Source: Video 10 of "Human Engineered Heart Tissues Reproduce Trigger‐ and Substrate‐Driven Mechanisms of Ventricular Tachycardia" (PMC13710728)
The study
The authors build millimetre-scale tissues (about 4 mm long) from human iPSC-derived cardiomyocytes and primary human ventricular fibroblasts in collagen, and use optical mapping to study arrhythmia mechanisms.

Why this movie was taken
The same tissue was mapped before (left half) and within 5 min after (right half) freezing part of its left head with a liquid-nitrogen-chilled copper pipe. It was in standard Tyrode's solution with blebbistatin to suppress contraction, and paced at 1 Hz at the right head. Which of two iPSC lines is not stated. Each half shows voltage (RH-237) and calcium (Rhod-2) signals, scaled 0–1 (blue low, red high); below, their Hilbert phase maps, where colour is position in the activation cycle; at the bottom, space for phase-singularity (rotor) tracks on the voltage channel and a table of times. The cryoinjured area is excluded. Acquired at 1000 frames per second; the clock is in ms. No scale bar.

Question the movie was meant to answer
How does electrical and calcium activity travel through the tissue before and after a focal injury, and does its pattern differ?

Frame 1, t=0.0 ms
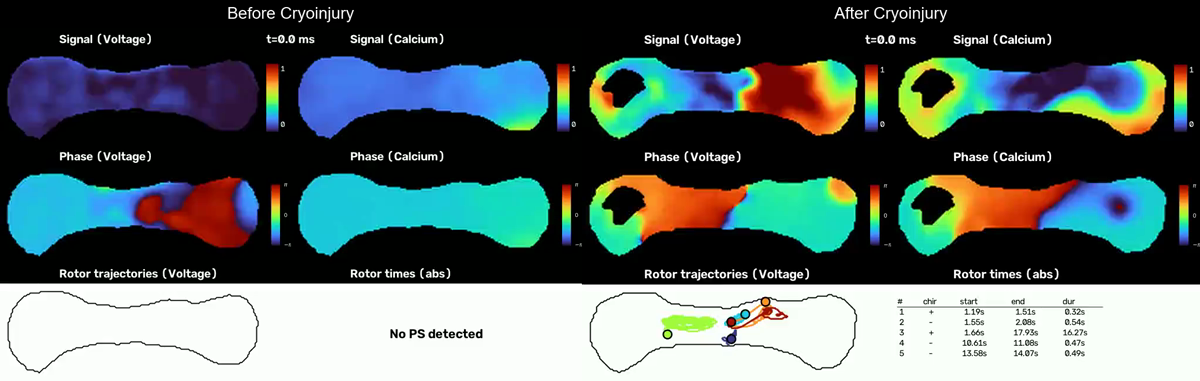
The tissue is a small strip of human heart muscle: iPSC-derived cardiomyocytes and ventricular fibroblasts in collagen, with two broad heads joined by a shank. Normally, a depolarised cardiomyocyte excites its neighbours through gap junctions, and its action potential opens L-type calcium channels, triggering calcium release, so the calcium rise trails voltage. Blebbistatin blocks contraction but leaves this signalling largely intact. Freezing kills part of the left head; the experiment asks whether the surviving tissue still conducts each paced beat as a single wave.

Before injury, the tissue is essentially at rest: RH-237 is low throughout and Rhod-2 is low except at the lower edge of the paced right head, either an early rise or leftover calcium. Its patchy voltage phase probably reflects noise in a flat signal.

After injury, the tissue is out of step with itself. Much of the right side is depolarised behind a sharp border in the shank, while the shank beyond is repolarised. Rhod-2 is still low across much of the depolarised region, consistent with recent excitation. The whole-recording summary lists five voltage phase singularities, one lasting 16.27 s, against none before. Their tracks lie in the shank and toward the right head, away from the frozen area, suggesting sustained reentry not anchored at the wound edge.

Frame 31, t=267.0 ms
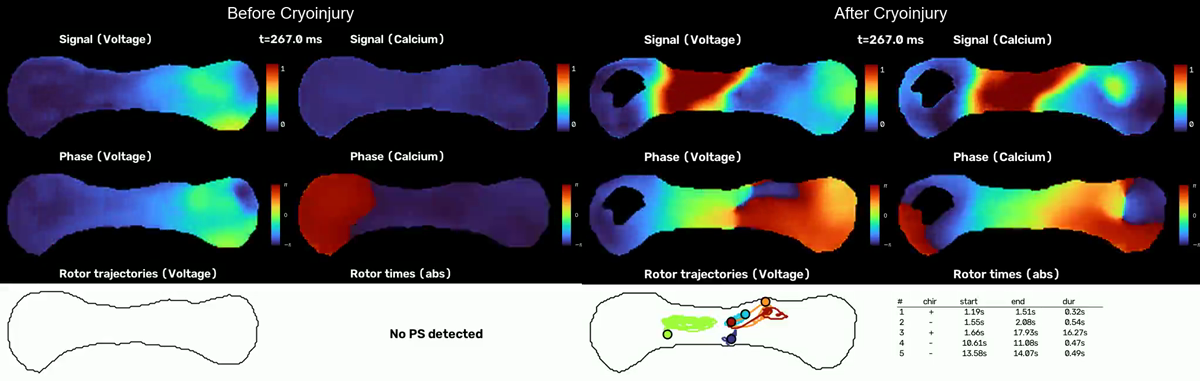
After injury, excitation crosses the shank late and then fills it. As the right side repolarises, depolarisation starts as a small mid-shank focus by 67 ms, intensifies by 133 ms, and by 267 ms spans the shank, with its leading edge near the injured head. The delay at the former sharp border suggests slow conduction through weakly coupled or still-recovering cells. Rhod-2 builds from the right shank leftward, consistent with calcium release following the wave. By 267 ms depolarisation also bulges back rightward along the upper edge, and voltage phase resets there: probably the wave re-entering recovered muscle. The earlier inference of sustained reentry needs qualifying for this moment, since the first listed singularity begins only at 1.19 s.

Before injury, voltage rises gradually from the paced head toward the shank while Rhod-2 falls throughout, so the earlier lower-edge calcium was leftover from a previous beat. This slow, incomplete rise without calcium release could be subthreshold depolarisation or signal smoothing.

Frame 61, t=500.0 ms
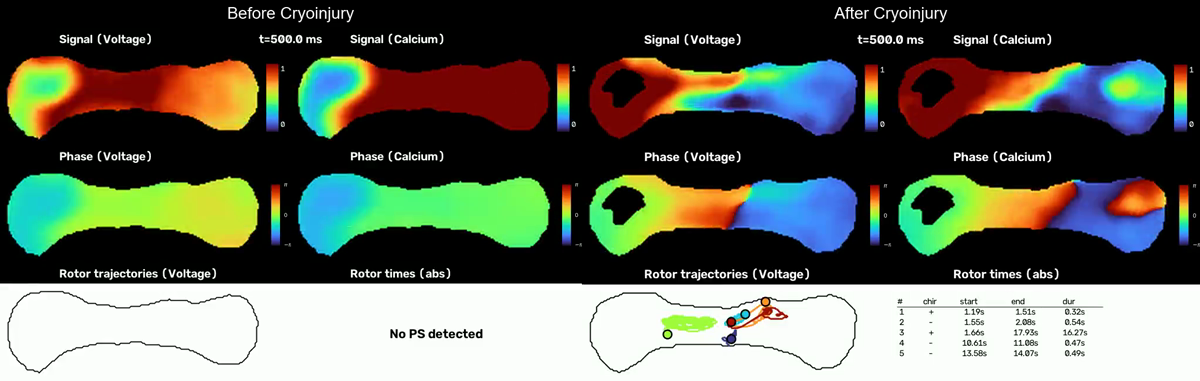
Before injury, the tissue fires one complete beat. The weak depolarisation near the paced head holds nearly steady until 400 ms, so it was not the propagating wave; by 467 ms full excitation has swept the right head and shank. The front then slows as it enters the left head, hugging its edges while the centre lags, probably because a narrow shank must supply current to a wider mass of resting cells. Rhod-2 rises close behind, and the right head begins repolarising first, as expected for one orderly wave.

After injury, the slow wave takes roughly 200 ms to invade the left head. It advances first along the upper side of the frozen area, then around both sides, leaving the surviving head depolarised by 500 ms, with calcium following. The lesion thus acts here as an obstacle the wave engulfs, with no circulation around it visible. Meanwhile the shank repolarises patchily and weak depolarisation spreads rightward along its upper edge, possibly the next re-entering excitation.

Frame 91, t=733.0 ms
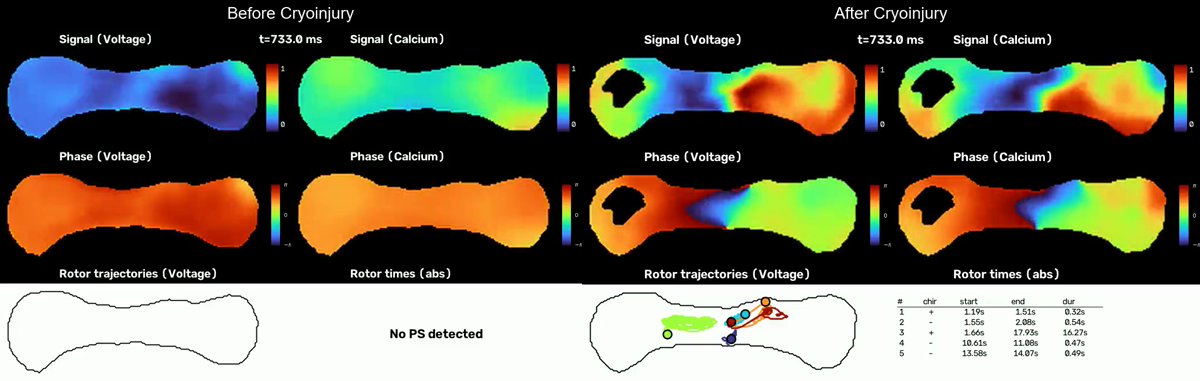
Before injury, the tissue completes its beat and returns to rest together. Excitation fills the left head by 533 ms, then repolarisation sweeps from the paced end, with the left head last, as it was last to activate. Rhod-2 falls more slowly, as cytosolic calcium is cleared mainly by SERCA and sodium–calcium exchange. It lingers at the lower edge of the right head, supporting the earlier leftover-calcium reading.

After injury, a new excitation builds while the injured head is still recovering. Strong depolarisation appears along the lower edge of the right head by 600 ms, wraps around its centre, and fills it by 700 ms with Rhod-2 rising too. By 733 ms it again stops at a sharp mid-shank border, much as at the start. This near-repeat after roughly 0.7 s is faster than 1 Hz pacing, suggesting reentry or an ectopic source, though a captured stimulus could contribute. The lower-edge onset weakens the idea that the upper-edge signal alone was the returning wave.

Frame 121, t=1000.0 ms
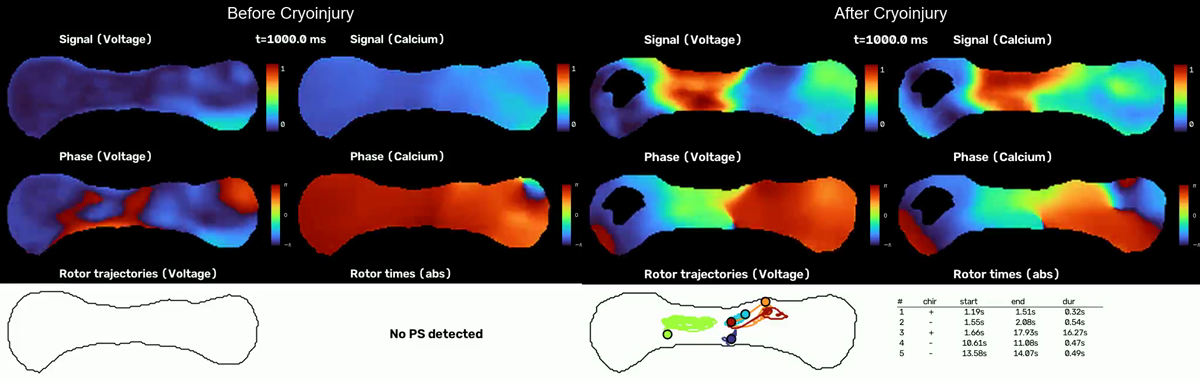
After injury, the same sequence of excitation repeats. As the right side repolarises, a narrow tongue of depolarisation pushes through mid-shank by 800 ms, widens along its upper side by 933 ms, and reaches the lower side by 1000 ms, ending near the injured head. Rhod-2 follows it. Successive excitations are about 700 ms apart in the upper shank and above the frozen area, too short for simple 1 Hz capture. The lower shank waits longer, about 820 ms, because this time it fires after the upper side rather than with it. Because the tongue extends from the depolarised right shank, the earlier "mid-shank focus" was probably slow conduction through a partial block, not an independent source. The surviving left head repolarises meanwhile, so it should be excitable when the wave arrives. A persistent phase border in the shank suggests the delay is local, away from the wound, but no full circuit is visible yet.

Before injury, the tissue rests as calcium clears. Its mottled voltage phase is probably noise in a flat signal, while faint depolarisation along the right head's lower edge resembles the pre-beat rise seen earlier.

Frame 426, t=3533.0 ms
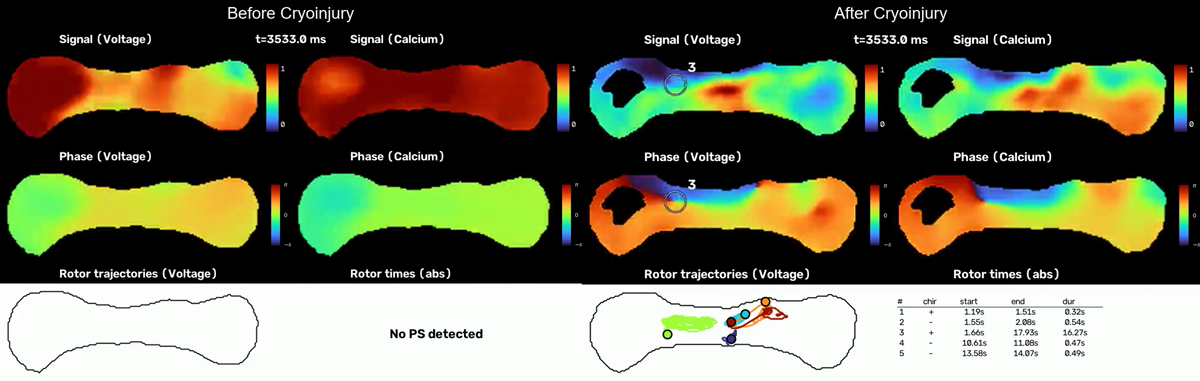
After injury, a one-way block turns the slow wave into a self-sustaining loop. Earlier waves came from the right head and excited the full width of the shank. At 1467–1667 ms, after the right head has stayed depolarised unusually long, the next wave crosses only the middle and upper shank. The lower shank stays near rest in RH-237 and Rhod-2, probably because it fired last in the previous beat and was still refractory. The wave rounds the frozen area and, at 1933–2000 ms, enters the lower shank from the injured head, reversing its former direction. Singularity 3 forms in living muscle at the neck at 1.66 s. The opposite-handed singularity 2 marks the right end of the same upper-shank wave until 2.08 s, so the loop is born as one half of a figure-of-eight.

The loop then repeats: upper shank at 2933 ms, above the frozen area by 3133 ms, its far and lower sides by 3300 ms, lower shank by 3400 ms and mid-shank at 3533 ms, with Rhod-2 following. A lap takes about 670 ms. Phase shows no net rotation around the frozen area, which favours a functional pivot. The right head's lower edge fires near 3333 ms, before the lower-shank return can reach it, so something else excites it.

Before injury, matching states at 2533 and 3533 ms show stable 1 Hz capture. The slow pre-beat rise recurs without calcium release, so it is not random noise.

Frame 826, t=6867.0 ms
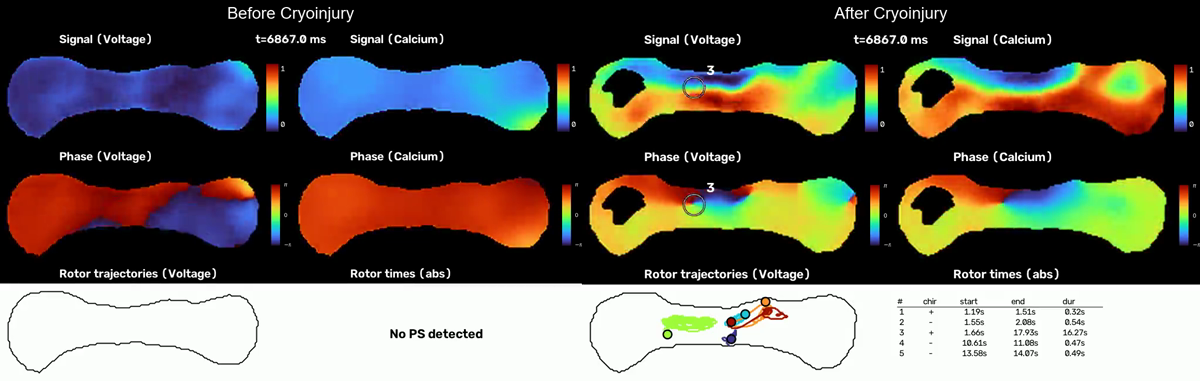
After injury, the rotating wave has become a stable, self-renewing rhythm that the 1 Hz stimulus neither entrains nor stops. The last lap repeats the circuit seen earlier: excitation runs toward the wound along the upper shank, rounds the frozen area by 6733 ms and fills the lower shank by 6867 ms, with Rhod-2 tracking it. Five laps since the last note average about 690 ms, against about 670 ms before, so the rotor has slowed slightly. The right head's lower edge depolarises at about 6000 and 6700 ms and fires once per lap in between, keeping rotor time rather than pacing time, so the rotor probably drives that head.

Singularity 3 shifts back and forth along the shank without leaving it. I should therefore widen the earlier "neck" location: the pivot is probably an elongated functional block in living muscle, with opposing currents on either side, although the wound may help shape the turn.

Before injury, matching states at 5867 and 6867 ms confirm that each stimulus still produces one wave, followed by rest.

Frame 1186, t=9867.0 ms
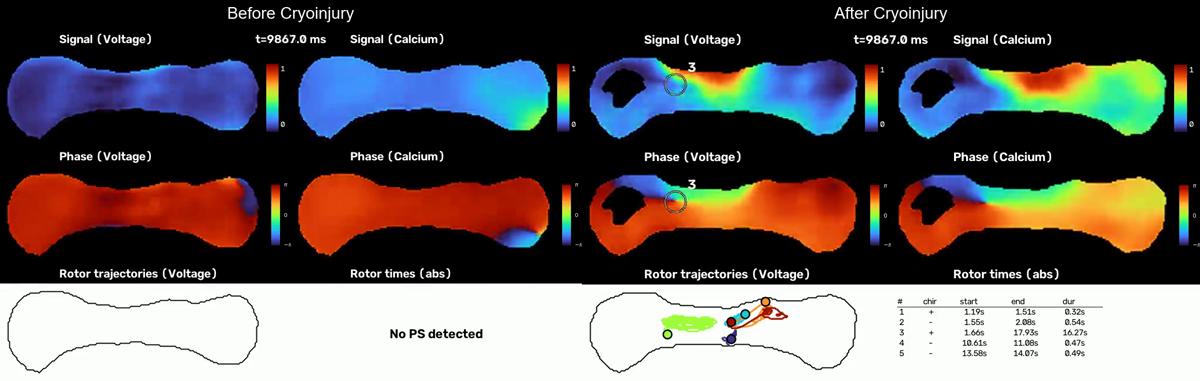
After injury, the rotor keeps running on the same path. The upper shank is depolarised at 9133 ms and again at 9867 ms. Between these, excitation passes above the frozen area, rounds its far side by 9500 ms and returns along the lower shank by 9633 ms, with Rhod-2 following. Four laps since the last note average about 700 ms, a little longer than before. Singularity 3 stays in living muscle near the neck, which fits a self-sustaining functional pivot.

The right head behaves as two regions. Its lower edge fires once per lap, slightly ahead of the lower shank, which supports rotor drive. Its upper shoulder is less regular: at 9500 ms it is already strongly depolarised while the neighbouring mid-shank is at rest, before the lower edge lights up at 9567 ms. Slow rightward conduction from the upper shank could explain that early signal, and local ectopy or a paced beat could contribute, but none has displaced the lower edge from rotor time.

Before injury, voltage and Rhod-2 nearly match their state three beats earlier, so 1 Hz capture remains stable, with the left head still activating last.

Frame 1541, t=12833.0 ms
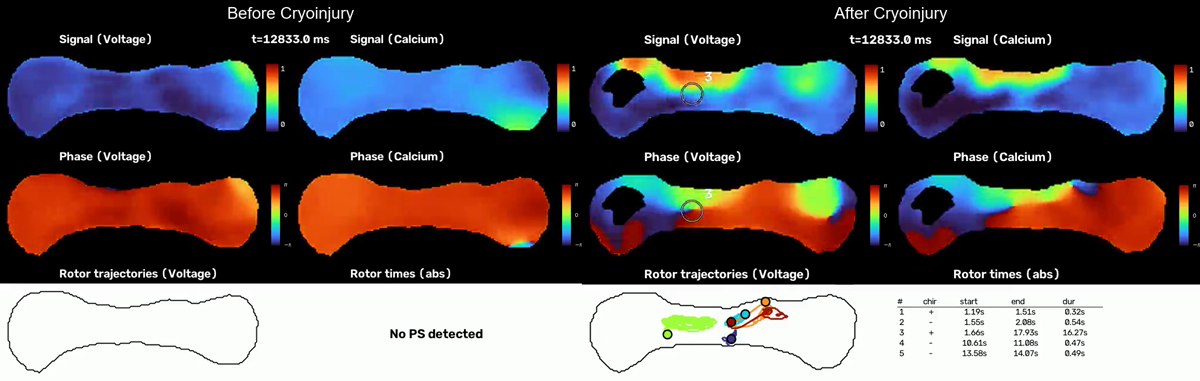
After injury, the same rotor still governs the tissue, about four laps on. Excitation runs along the upper shank at 12067 ms, rounds the frozen area by 12333 ms, returns along the lower shank by 12467 ms and turns up through mid-shank by 12600 ms, with Rhod-2 following. Laps now average about 715 ms, so the rotor has slowed slightly again without losing its path.

From 10.61 to 11.08 s an opposite-handed singularity marks the right end of the upper-shank wave while singularity 3 marks its left end. For that lap excitation is arranged as a figure-of-eight, with a second arm toward the right head, as it was when the loop began. The extra pivot vanishes without dislodging singularity 3, so the left loop does not depend on a stable partner.

The right head excites around its rim by 12467 ms while RH-237 stays low in its core. The core's weak depolarisation recurs at 12067 and 12833 ms, closer to rotor than pacing time, and Rhod-2 there rises once per lap, which makes rotor drive of that head likely. Rhod-2 is low at those two times, so this late voltage signal may be passive current spread or a dye artefact.

Before injury, a single wave again reaches the left head last at 12467 ms, confirming preserved capture.

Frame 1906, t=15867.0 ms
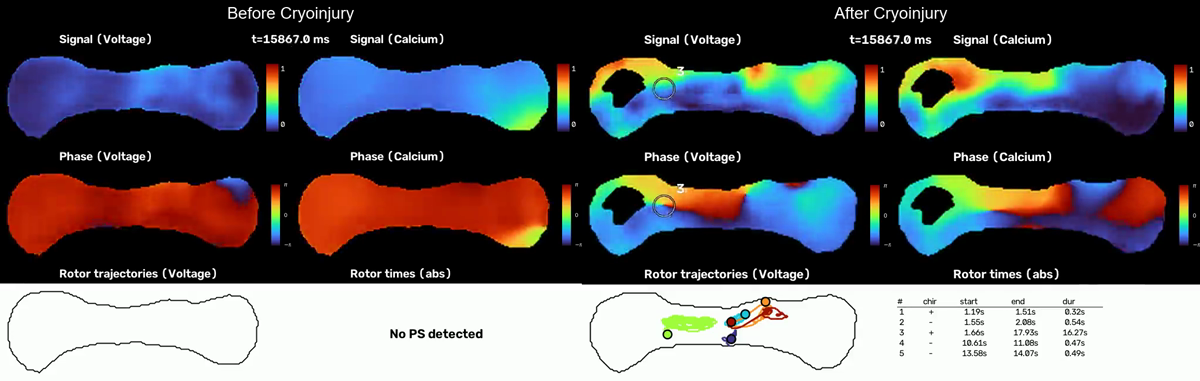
After injury, the same rotor persists, about four laps on, without breaking up. Laps average about 718 ms, close to the last interval, so the earlier slight slowing has nearly levelled off. The upper side of the injured head is depolarised at 15133 and again at 15867 ms. From 13.58 to 14.07 s an opposite-handed singularity again marks the right end of the upper-shank wave opposite singularity 3, as near 10.6 s. Its return to the same place suggests a favoured second turning point where the shank widens into the right head, while the left loop survives its loss.

The right head depolarises at its upper shoulder by 15867 ms, while Rhod-2 there is still low, as expected early in excitation. At the matching rotor stage, 15133 ms, it was weaker, so the shoulder's timing against the rotor varies. The head is also well depolarised by 15267 ms, before the lower-shank return strengthens, and its lower edge still fires once per lap. The impulse therefore probably comes from the preceding upper-shank wave by slow rightward conduction, although its route is not clear.

Before injury, 1 Hz capture is unchanged. Rhod-2 lingering at the right head's lower edge clears before the next beat, supporting slow local clearance.

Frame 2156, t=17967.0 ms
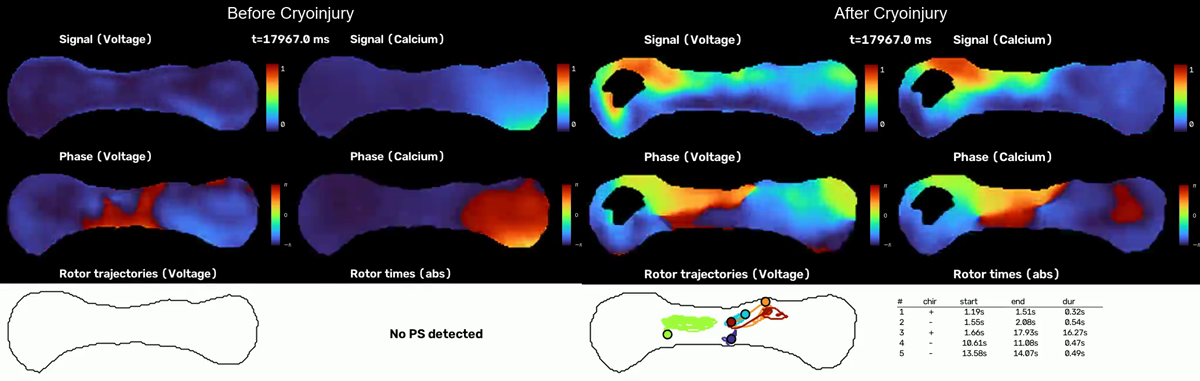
After injury, the rotor completes another lap and is still propagating at 17967 ms, so the movie does not show the arrhythmia stopping. Excitation fills the upper shank and upper injured head by 17200 ms, rounds the frozen area to the lower shank by 17467 ms, turns up through mid-shank by 17700 ms and heads back toward the wound, with Rhod-2 following. Laps stay near 720 ms. The table ends singularity 3 at 17.93 s, but the upper-shank wave continues beyond that. Detection probably failed near the recording's end, where Hilbert phase is unreliable.

The right head's partial depolarisation at 15867 ms recurs at 17333 ms, two laps later, and its high Rhod-2 recurs at 16967 and 17700 ms. Its lower edge has kept one firing per lap throughout. This again favours rotor drive over 1 Hz pacing.

Before injury, the last stimulus still produces one wave, reaching the left head last, then rest.

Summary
In this tissue, coupled cardiomyocytes relay excitation cell to cell, and calcium release follows.

Before injury, every 1 Hz stimulus produced one wave, 18 in 18 s. At 433–533 ms excitation swept from the paced head through the shank and filled the left head last; Rhod-2 followed, then all returned to rest.

After injury, the tissue was already out of step at 0 ms. Waves about 700 ms apart left the right head, crossed a sharp mid-shank border late and engulfed the frozen area. At 1.47–1.67 s one wave failed in the lower shank, crossed the upper shank, rounded the wound and came back through the unexcited lower shank by 2.0 s. This one-way block started the lasting rotor (listed 1.66–17.93 s). Each lap ran toward the wound along the upper shank, past the frozen area, back along the lower shank and up through mid-shank, with calcium following by roughly 15–40 ms. Laps lengthened from about 680 ms (2–5 s) to 700 ms (5–10 s) and 720 ms (10–18 s). In the rotor, about 1 mm of upper shank takes about 90 ms to cross, whereas before injury the shank fired within about one 33 ms display step. Slow conduction probably lets muscle recover before each return. The wave was still propagating at 17967 ms.

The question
The movie answers this clearly for the pattern, but only partly for the cause. Before injury, voltage and calcium travel as one paced wave, with no listed singularity and rest between beats, apart from a slow pre-beat voltage rise near the paced head (467–733, 3533 and 12833 ms). After injury, they circulate as one dominant, sustained rotor alongside four brief singularities. Pacing neither entrains nor stops it: even the paced head's lower edge fires once per lap and shows no separate 1 Hz rhythm. No stimulus marks are shown, so failed capture and failed delivery cannot be told apart. The block that formed the rotor is visible, but the source of the fast, slow-conducting waves already present at 0 ms is not. Two further tissues in the paper's companion movies also lack rotors before freezing and sustain them afterwards, but they were chosen for long rotor tracks. Without a sham control here, freezing is the likely trigger, not proven.

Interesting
1. *The pivot is elongated and lies off the wound.* Phase makes no net turn around the masked area, so the wave passes the lesion on both sides and does not circulate around it. A line of functional block in the shank fits better. I am fairly confident. Test by moving or resizing the lesion, cutting between pivot and wound, and mapping refractoriness and connexin-43.

2. *The rotor may be one half of an unstable figure-of-eight.* Opposite-handed singularities appear at the right end of the upper-shank wave at 1.55, 10.61 and 13.58 s. Voltage phase shows similar unlisted turns there in other laps, but calcium rarely does. The right head's lower edge fires about 55 ms before the lower shank, so the lower-shank return cannot feed it, and the two fronts probably merge before mid-shank. In infarct border zones, a one-way block line can produce such double loops, and abrupt widening of tissue promotes block [PMC4533242]; the shank–head junction may act similarly. Confidence is moderate. Test with faster mapping of the right shoulder and a cut across it.

3. *A slow depolarisation without calcium release recurred near the paced head before beats in the uninjured tissue.* It reached roughly a third to over half of full scale, and a similar rise appears in one of the two companion tissues. It could be pacemaker-like drift in immature cardiomyocytes, or a filtering or electrode artefact. I am sure it recurs, unsure of its origin. Test with microelectrodes, unpaced recordings and ivabradine.

